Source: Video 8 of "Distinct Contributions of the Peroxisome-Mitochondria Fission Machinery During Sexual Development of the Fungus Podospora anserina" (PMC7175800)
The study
The authors delete the genes FIS1 or DNM1, whose counterparts in other organisms act in the division of peroxisomes and mitochondria, and examine both organelles in vegetative hyphae and through sexual development.

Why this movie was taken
It is part of the description of peroxisomes in living vegetative hyphae. It shows a growing leading hypha with a ramification (branch point) in a Δfis1 strain (FIS1 deleted). Peroxisomes are labelled with FOX2-GFP (green), a peroxisomal fatty-acid β-oxidation enzyme tagged at its own gene. Left panel: FOX2-GFP alone. Right panel: FOX2-GFP merged with bright field. According to the methods, live hyphae came from whole colonies grown for 24 h on M2 agarose and were imaged by confocal microscopy at 27°C. The paper says that leading hyphae have a growing apical region, followed by a region where large spherical vacuoles accumulate. The printed clock is in min:sec and runs from 0 to 05:01 (238 frames, about 1.3 s apart if evenly spaced). Scale bar 5 µm.

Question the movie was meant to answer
What do peroxisomes look like, where are they, and how do they move in a branching hypha without FIS1?

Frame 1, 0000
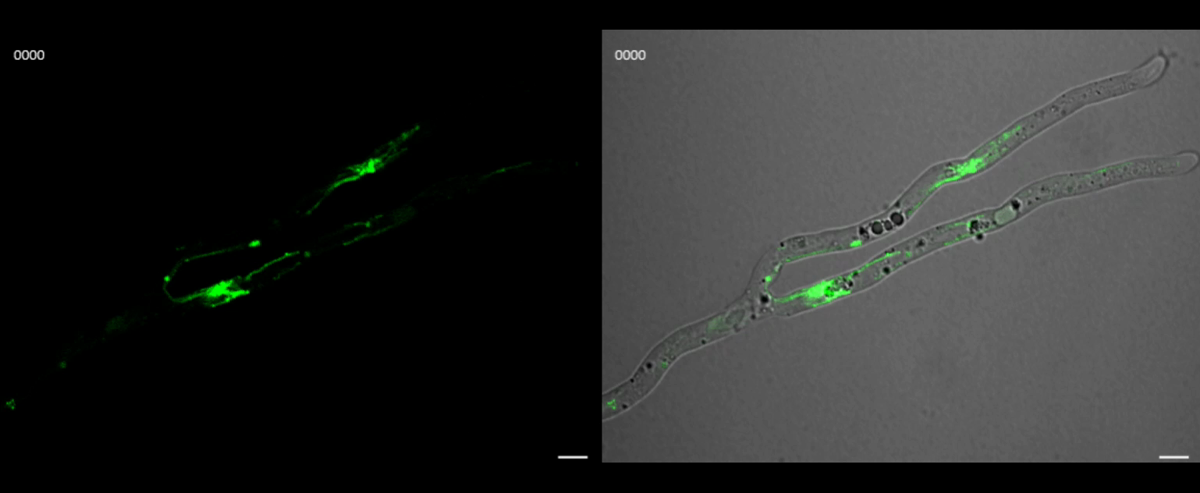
Peroxisomes in this hypha are single-membrane compartments that import FOX2, a fatty-acid β-oxidation enzyme, so FOX2-GFP marks their matrix. In fungi generally, Fis1 at the membrane helps recruit the dynamin Dnm1, which constricts and cuts elongated peroxisomes into small units. In other filamentous fungi, a small share of these units (about 5%) makes fast directed runs, dragged along microtubules by early endosomes, while most jostle at random (PMC5176036). Deleting FIS1 should weaken the cutting step, and the movie asks what shape the organelles then take, and whether they can still move and be shared between two branches.

At the start, the peroxisomes are few, long and very uneven in distribution. Each branch holds one dense tangle with thin tubules running along the hyphal axis, as expected if growth continues while fission fails. One tubule leaves the lower branch's tangle, bends around the fork and runs into the upper branch, more than 20 µm in all, with a bead along it and a bulb at its end; it could also be several organelles lined up. Both apices contain little FOX2-GFP, and the parent hypha has a few spots, faint haze and one cluster far behind the fork. Bright field shows intact, cytoplasm-filled tips, but one frame cannot show growth or transport.

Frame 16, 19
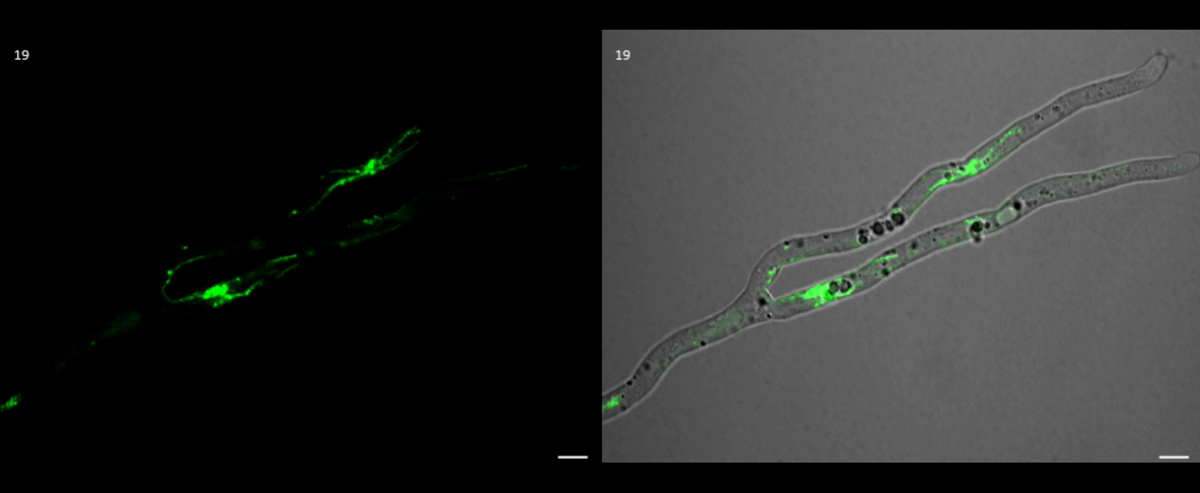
Without FIS1, the hypha grows while its large peroxisome masses barely move and small peroxisomes and tubule ends run freely. The upper apex pushes about 0.6 µm into the agar in 19 s, near 2 µm/min, whereas neither tangle shifts clearly along its wall. Beside a row of dark, refractile bodies in the upper branch, a small FOX2-GFP spot steps back about 1.5 µm, then runs about 4.5 µm toward the apex, mostly between 6 and 14 s, and stops just behind the rear tubule of that branch's tangle; fusion is not shown. Such a reversing run, near 0.5 µm/s, fits intermittent motor transport better than bulk flow, which should carry neighbours along. The dark bodies are probably lipid droplets: in later work on this fungus, the large "vacuoles" of this hyphal zone took up a neutral-lipid dye and not vacuolar dyes (PMC12427119).

The lower tangle's two forward tubules form a closed loop by 10 s and are separate ends again by 19 s, so these tubules are flexible, perhaps pulled or pushed locally, or their tips met and parted. The terminal bulb in the upper branch dims into a blur, which suggests loss of focus rather than fission.

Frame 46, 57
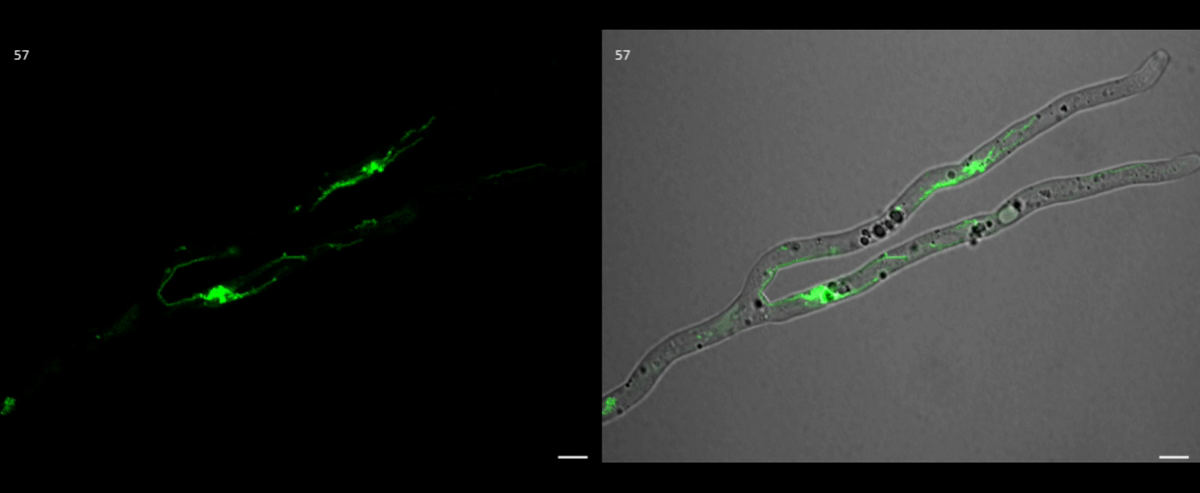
Without FIS1, the hypha still reaches out and pulls back its peroxisome tubules, while the bulk of each organelle creeps. In the upper branch, the leading tubule barely moves until about 33 s, then its end runs roughly 6 µm toward the apex in about 5 s as a thin, faint line, and has slipped back about 3 µm by 57 s. That speed, near 1 µm/s, and the reversal suggest motors pulling on the tubule end, perhaps through hitchhiking, against a tangle too large to follow.

In the lower branch, a forward tubule kinks, straightens and at 50 s nears a thin distal peroxisome, but a gap of roughly 4 µm, with one small round peroxisome in it, separates them at 57 s. This shows approach, not fusion or fission.

The fork-spanning tubule persists, losing its bright bead and becoming smoother, perhaps as matrix redistributes or focus shifts. Its terminal bulb briefly brightens at 25 s, supporting the focus explanation. The spot behind the upper tangle stays separate.

The upper apex grows about 1.4 µm more, with a trace of FOX2-GFP just behind it, while both tangles and the lipid droplets advance roughly 1 µm along the wall, so the cytoplasm appears to move up slowly behind the tip.

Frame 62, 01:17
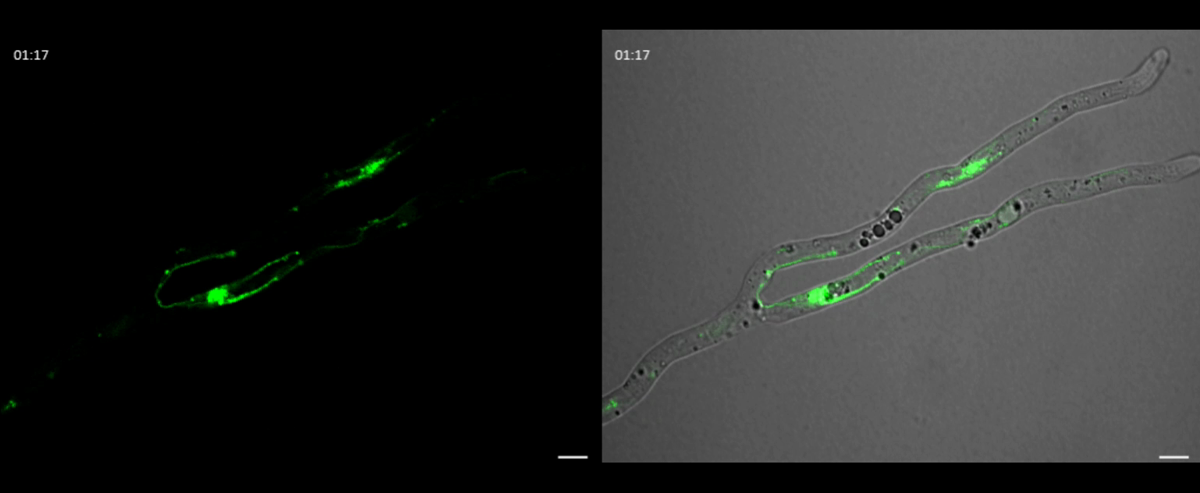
Peroxisome tubules are now trading places in the lower branch while their tangle creeps forward only about 0.6 µm. Up to 01:07 the upper of its two forward tubules slips back about 2 µm and folds at its end. Between 01:07 and 01:11 its lower neighbour lengthens by about 4 µm to meet the small round peroxisome and the thin distal one beyond it, then draws back slightly. At roughly 1 µm/s this is far too fast for membrane growth; motors are probably drawing out existing membrane, although an out-of-focus stretch coming into view is possible. The line looks almost continuous at 01:11 but shows a small gap by 01:17, so contact is supported and lasting fusion is not.

The upper branch's tangle becomes more compact as its rear tubule shortens by about 3 µm, while the spot behind it keeps its distance from the lipid droplets. Its forward tubule fades, perhaps through defocus, so this is not evidence of fission. The fork-spanning tubule's bulb sharpens again, confirming it persists. The upper apex adds nearly 1 µm, so these exchanges take place in an actively extending hypha.

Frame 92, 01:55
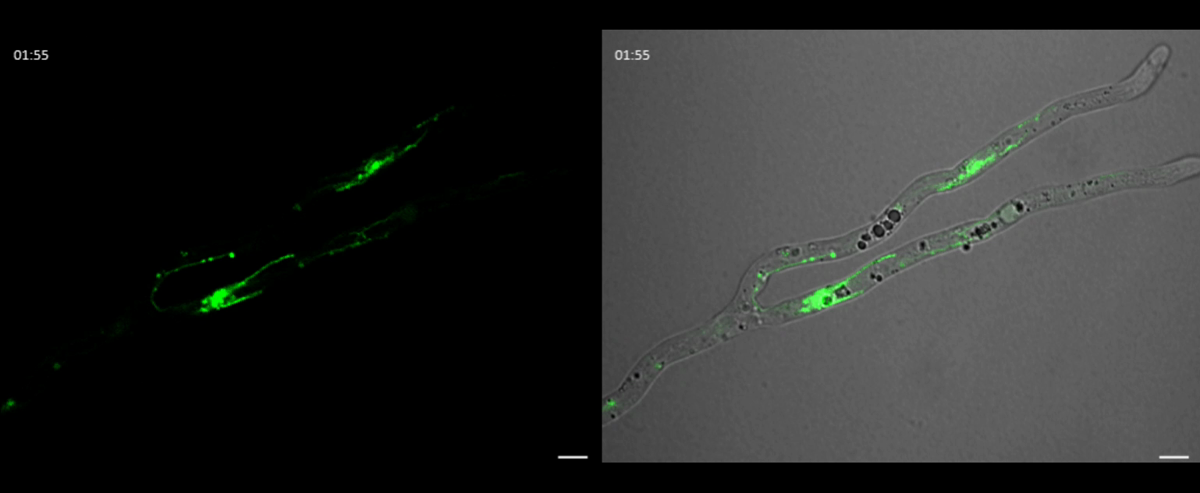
Without FIS1, the lower-branch tangle is reeling in one of its two forward tubules. The lower tubule backs off by about 5 to 6 µm, mostly from 01:30 to 01:55, at a fairly even 0.2 µm/s, while the other tubule unfolds its hooked end and keeps most of its length. This is slower than the earlier reaches, so elastic recoil or slow dynein-type pulling could both explain it. A spot it had touched does not follow, so the contact was temporary or a fragment was left behind; scission is not resolved.

The upper tangle's rear tubule reaches back about 3 µm by 01:23 and withdraws between 01:30 and 01:42. Its forward tubule reappears, supporting defocus over fission earlier.

Near the large pale vacuole, thin peroxisomes rearrange into parallel, then Y-shaped strands, either branching or crossing. By 01:55 the fork-spanning tubule looks beaded and dim at the bend, perhaps through constriction or focal change, so a break is not established.

In the parent hypha, a peroxisome moves about 3 µm toward the fork, at least twice as far as either the local wall or the tangles would carry it, so supply from behind continues. The upper apex grows about 1.5 µm, and the upper tangle advances by a similar distance along its wall.

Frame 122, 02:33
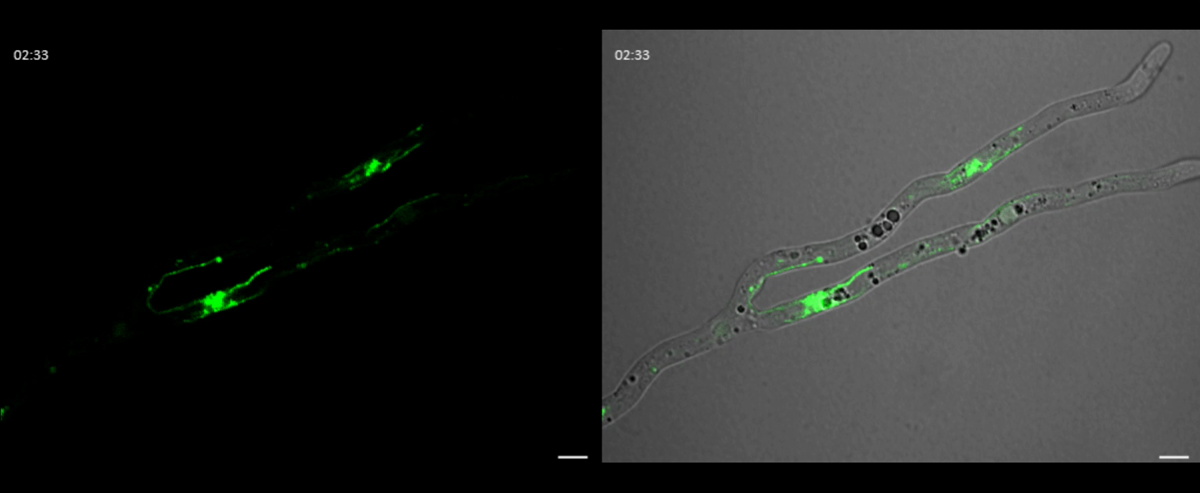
Without FIS1, several long peroxisome tubules are now being drawn back toward their tangles. In the lower branch, the remaining forward tubule loses about 4 µm at a fairly steady 0.1 µm/s and looks brighter as it shortens. Slow minus-end motors, membrane tension or recoil after motors let go could all do this; cytoplasmic drift cannot, because tangle and droplets are creeping the other way.

The fork-spanning tubule slides along its length toward the lower tangle: its terminal bulb and the bead at the bend each move about 2 µm along the wall. Moving together supports one connected organelle, and the bend looks continuous again, which argues against a lasting break.

A rear tubule of the upper tangle reaches toward the parked organelle by 02:08, then fades. From about 02:21 that organelle lengthens and comes apart: its brighter part moves about 3 µm toward the tangle and a dim spot stays behind. This could be scission without Fis1 or two neighbours separating.

Near the large pale vacuole, the Y-shaped strands give way to beads and short segments, while one thin peroxisome runs about 8 µm past it toward the lower apex between 02:18 and 02:33. The upper apex grows about 1.6 µm.

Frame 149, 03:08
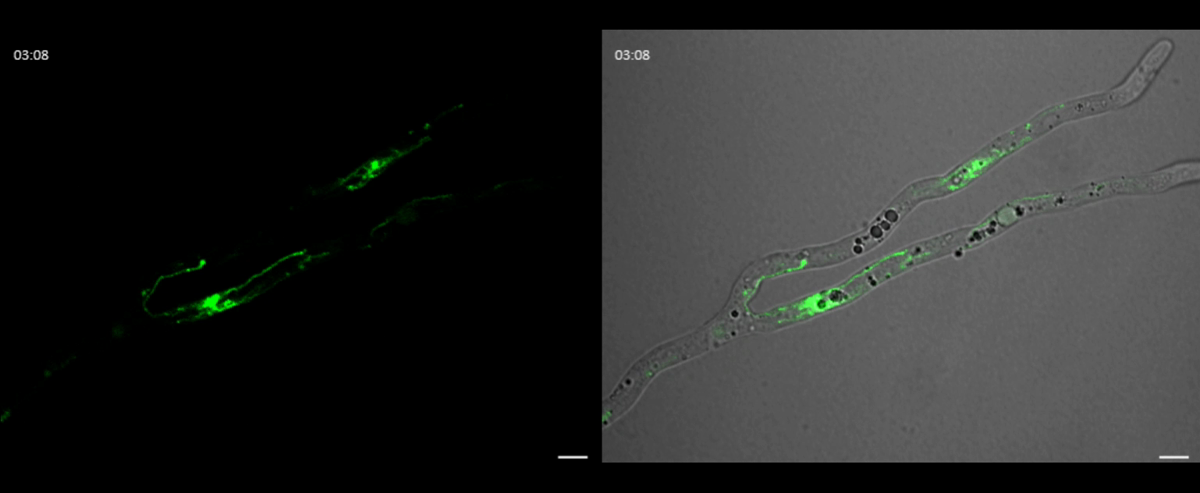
Without FIS1, the lower-branch organelle now reverses its retraction and sends the forward tubule back out. The short, bright tubule at 02:33 lengthens by roughly 9 µm by 02:45, mostly in a few seconds after 02:36, and becomes thinner and dimmer; its far end then overlaps distal neighbours, so the length is approximate. Stored membrane and matrix are therefore probably drawn out of existing organelle by motors, rather than newly made. The tubule is beaded at 02:40 and 02:50 but smooth at 02:45 and from 02:56. Such reversible beading suggests pearling under tension, or undulation through focus, not fission. After 02:50 its bright end slips back 2 to 3 µm.

The upper branch also extends a thin, spotted line about 7 µm toward its apex by 02:56, which then holds; its continuity with the looser tangle is unclear.

The fork-spanning tubule's bulb retreats about 2 µm along the wall, most of it in one step near 03:05, when its end kinks. A step like that looks like a pull or a release of tension rather than steady flow. The upper apex grows about 1.4 µm and the upper tangle follows by about 1 µm.

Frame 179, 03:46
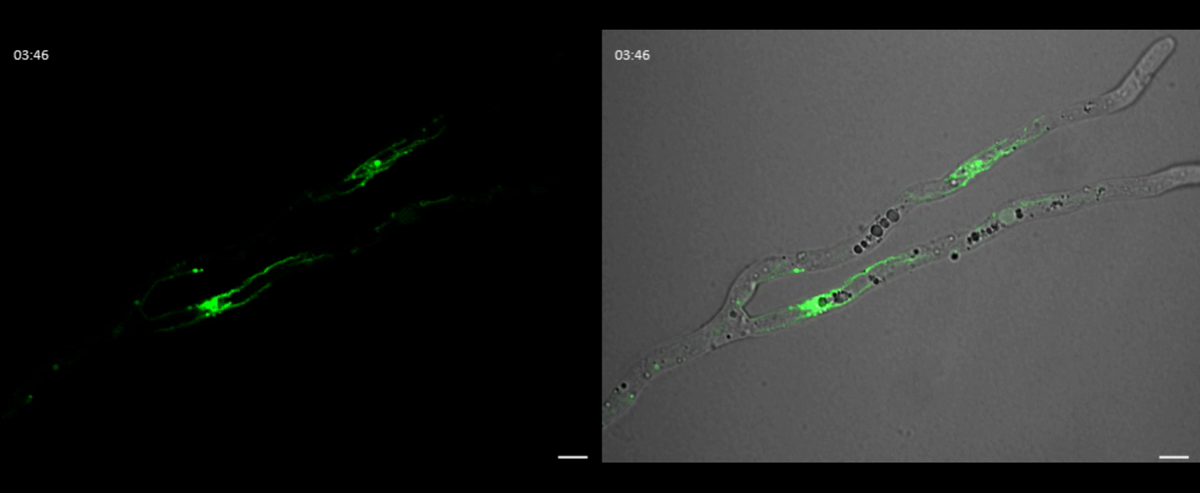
Without FIS1, the hypha sends tubules in both directions from its two peroxisome masses. In the lower branch, the forward tubule gains about 4 µm by 03:27, then turns wavy. This suggests its tension slackens, perhaps as motors let go. Its thinner neighbour brightens as it shortens by roughly 4 µm between 03:33 and 03:40, and a rear tubule reaches several micrometres toward the fork.

The upper tangle opens into parallel strands and loops and extends a rear tubule toward the lipid droplets, while its forward end holds until about 03:33, then withdraws some 3 µm. Such opposite movements within one mass fit local motor pulling better than cytoplasmic flow.

The fork-spanning tubule's bulb nearly keeps its place, moving back less than 1.5 µm along the wall, and from about 03:33 a smaller bead shows about 1 µm beyond it as the shaft dims. This could be Fis1-independent constriction, an unfolding hooked end or a neighbouring organelle; scission is not resolved.

The parent hypha also passes peroxisomes forward: the rear cluster sends one end about 4 µm toward the fork between 03:16 and 03:28, and a separate spot follows by nearly 3 µm. The upper apex grows about 1.8 µm.

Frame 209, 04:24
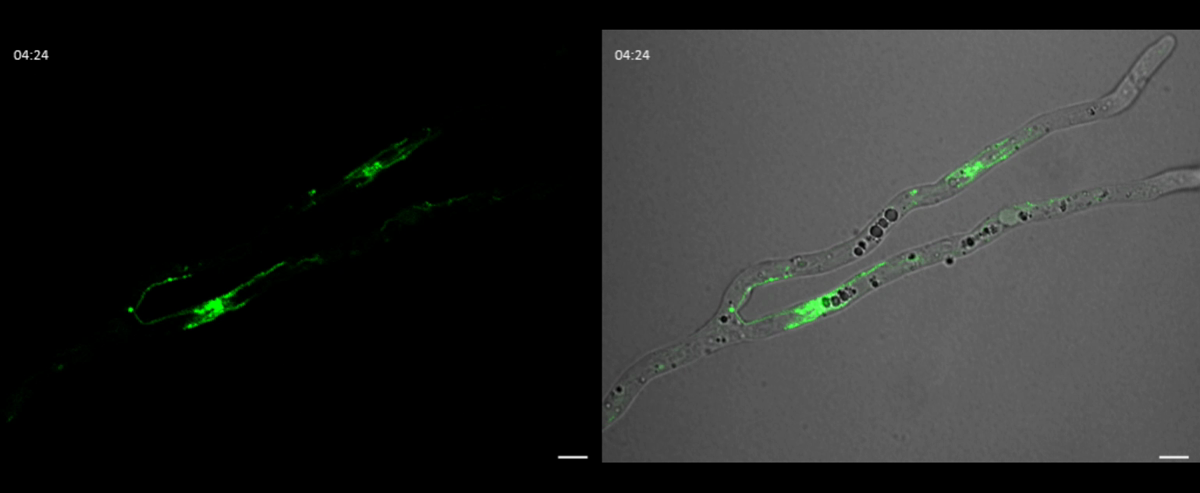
Without FIS1, the hypha is gathering several tubules back toward its two masses. The lower tangle's rear tubule loses about 5 µm by 04:11 and becomes a short bright stub, probably as membrane and matrix pack together. Its main forward tubule straightens and draws back several micrometres by 04:05, leaving faint distal pieces beyond a gap. They may be separate neighbours or fragments, since scission is not resolved.

The fork-spanning tubule's bulb slides nearly 4 µm along the wall toward the fork, while a thin tail still extends beyond it. The bulb is therefore a swelling within the tubule, so the bead seen ahead of it before was more likely connected tail than a fission product. From 04:05 the bead at the bend moves over 1 µm toward the parent hypha and the bend sharpens into a V, as if motors tug there.

The upper tangle's rear tubule withdraws from a spot with a short hooked tail. This spot traces back to the organelle that moved up toward the tangle at about 02:26, so it is probably not a piece newly left behind. The upper apex grows about 1.3 µm, but the upper tangle now scarcely advances along its wall.

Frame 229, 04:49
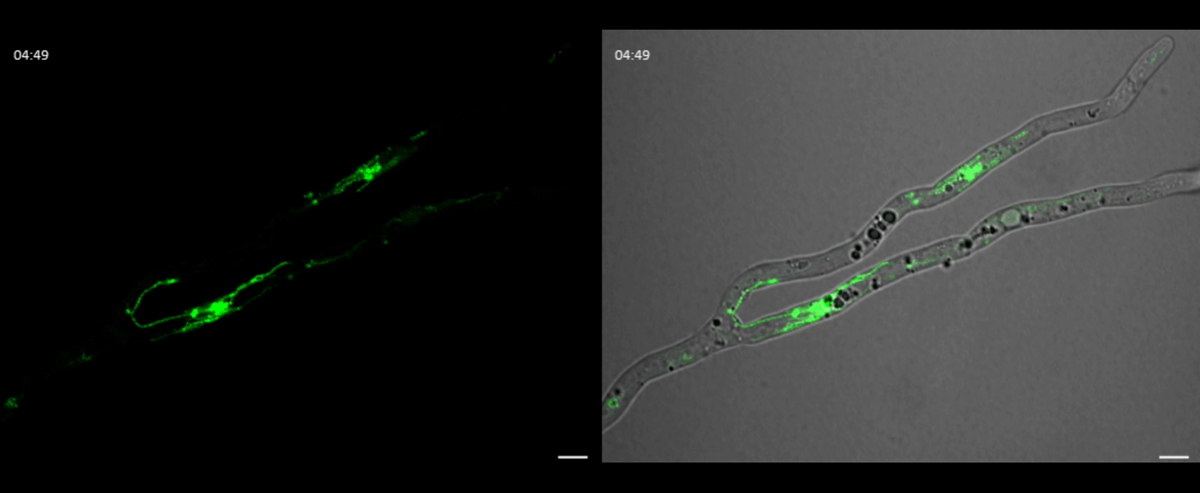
Without FIS1, the lower tangle switches from gathering tubules to sending them out again. By 04:49 its rear tubule runs about 6 µm farther toward the fork as a thin line. The shorter of its forward tubules gains roughly 3 to 4 µm after 04:40, thinning and dimming, as expected if motors draw out stored membrane. The main forward tubule keeps its length, and scission from the spots beyond is still unresolved.

The fork-spanning tubule retracts its end in the upper branch by another 1.5 µm or so along the wall, while a bright swelling forms where it enters the lower tangle. Matrix and membrane are probably collecting there. The upper tangle reaches back 2 to 3 µm but stays short of the parked organelle, whose hooked tail has rounded into a second spot.

FOX2-GFP just behind the upper apex, until now barely detectable, brightens from about 04:37, and in the parent hypha a peroxisome brightens into a ring while a longer one moves a few micrometres toward the fork. Cell outlines also change, so refocusing may reveal peroxisomes already present; the early impression of nearly empty tips may be partly optical. The upper apex advances only about 0.3 µm, so growth has slowed or the shift in focus hides it.

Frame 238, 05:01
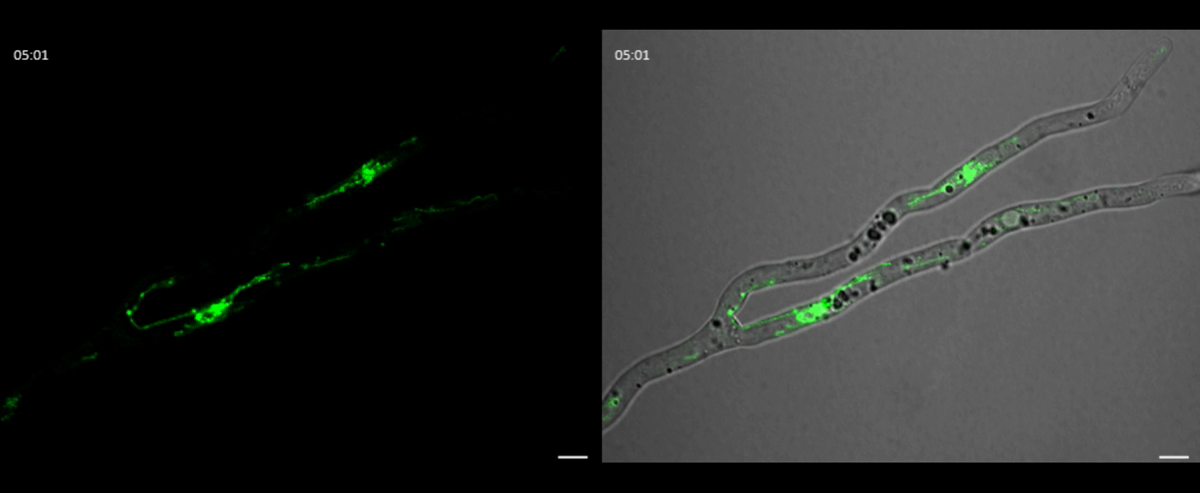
Without FIS1, the hypha ends the movie with both peroxisome masses intact and their tubules moving in opposite directions. The upper tangle sends its rear tubule about 4 µm toward the lipid droplets within roughly 5 s, and it reaches the parked organelle. One of that organelle's two spots fades while the other lies in line with the tubule's end to 05:01, so contact now looks more lasting, but fusion would need proof of shared matrix.

The lower tangle reverses again, drawing its rear tubule in by nearly 4 µm, fastest before 04:54, as it thickens. Its shorter forward tubule also withdraws or leaves focus, while the main one holds. The mass opens into a ring, perhaps a loop or a wrap around a lipid droplet or vacuole.

The fork-spanning organelle persists, dimmer and beaded. FOX2-GFP shifts a few micrometres to the very front of the upper apex, whose outline is now too defocused to judge growth. FIS1 is therefore dispensable for tubule motility, though sharing between branches remains uneven.

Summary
In this Δfis1 hypha, a few large peroxisome masses send out thin tubules that extend and retract repeatedly. The lower branch's tubules reach out by about 01:11, are reeled in by 02:33, extend again by 02:45 and reverse several more times before 05:01. The fast reaches, about 1 µm/s or slightly more, suggest motors drawing out existing membrane. Slower withdrawals could be motor pulling or recoil. One long tubule runs around the fork, and its bulb in the upper branch withdraws roughly 10 µm toward the fork.

The hypha grows throughout most of this. The upper apex pushes about 10.5 µm through the agar by 04:24, near 2.4 µm/min, then appears to slow as focus changes; the lower apex leaves the field. The field slides backward along the hypha, together with the agar, so the tip only seems to stand still. Relative to the wall, the upper tangle advances about 7 µm, the lower one about 5 µm and the large droplets about 6 µm. The tangles are therefore not anchored to the wall; they travel with the surrounding cytoplasm, more slowly than the tip. Peroxisomes in the parent hypha also move toward the fork in short bursts.

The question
The movie answers this well for one hypha. Without FIS1, peroxisomes appear as dense tangles with long, sometimes beaded tubules plus some small spots (00:00, 01:17, 02:33). Tubule ends move in both directions along the hypha, while the tangles keep roughly to the pace of the nearby droplets. Position is uneven: each branch has one main mass well behind its apex, and the parent hypha and apices have little, although faint FOX2-GFP sits behind the upper apex. The lower tangle lies around dark droplets that are probably lipid stores (PMC12427119), a plausible place for a β-oxidation enzyme.

The study's wild-type movie looks very different: some 40 to 65 mostly small peroxisomes spread along both branches, the largest holding about 6 to 14% of the signal. Here there are about 10 to 25 separable objects, and one holds about half. The Δdnm1 movie also shows elongated, clustered peroxisomes. This supports a division defect, but single hyphae recorded separately cannot prove it. No fission or fusion is resolved; the closest case is a small organelle that comes apart into two spots after 02:21.

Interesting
First, droplets and peroxisome masses advance relative to the wall as the tips grow, which could let large organelles follow an apex by cytoplasmic migration. In another fungus, myosin-5 activity drifts peroxisomes slowly tipward when microtubules are absent (PMC4895713), although far more slowly than here. I am sure of the relative movement and unsure of its cause. Depolymerising microtubules or actin, with the wall as reference, would test it.

Second, the fork-spanning tubule's bulb retreats toward the fork and its bead at the bend shifts about 4 µm the same way, while the lower tangle moves about 5 µm away from the fork. The advancing tangle may be hauling the tubule around the fork, leaving the upper branch with less peroxisome. The bulb and bead move in steps while the tangle moves steadily, so motors could also pull. Photobleaching part of the shaft would test continuity, and laser cutting would reveal tension.

Third, the lower forward tubule beads and smooths reversibly between 02:40 and 02:56. Tension or assembling constriction sites could do this, or focus changes. My confidence is low. Fast z-stacks with a membrane marker and tagged Dnm1, compared with Δdnm1, would separate these.

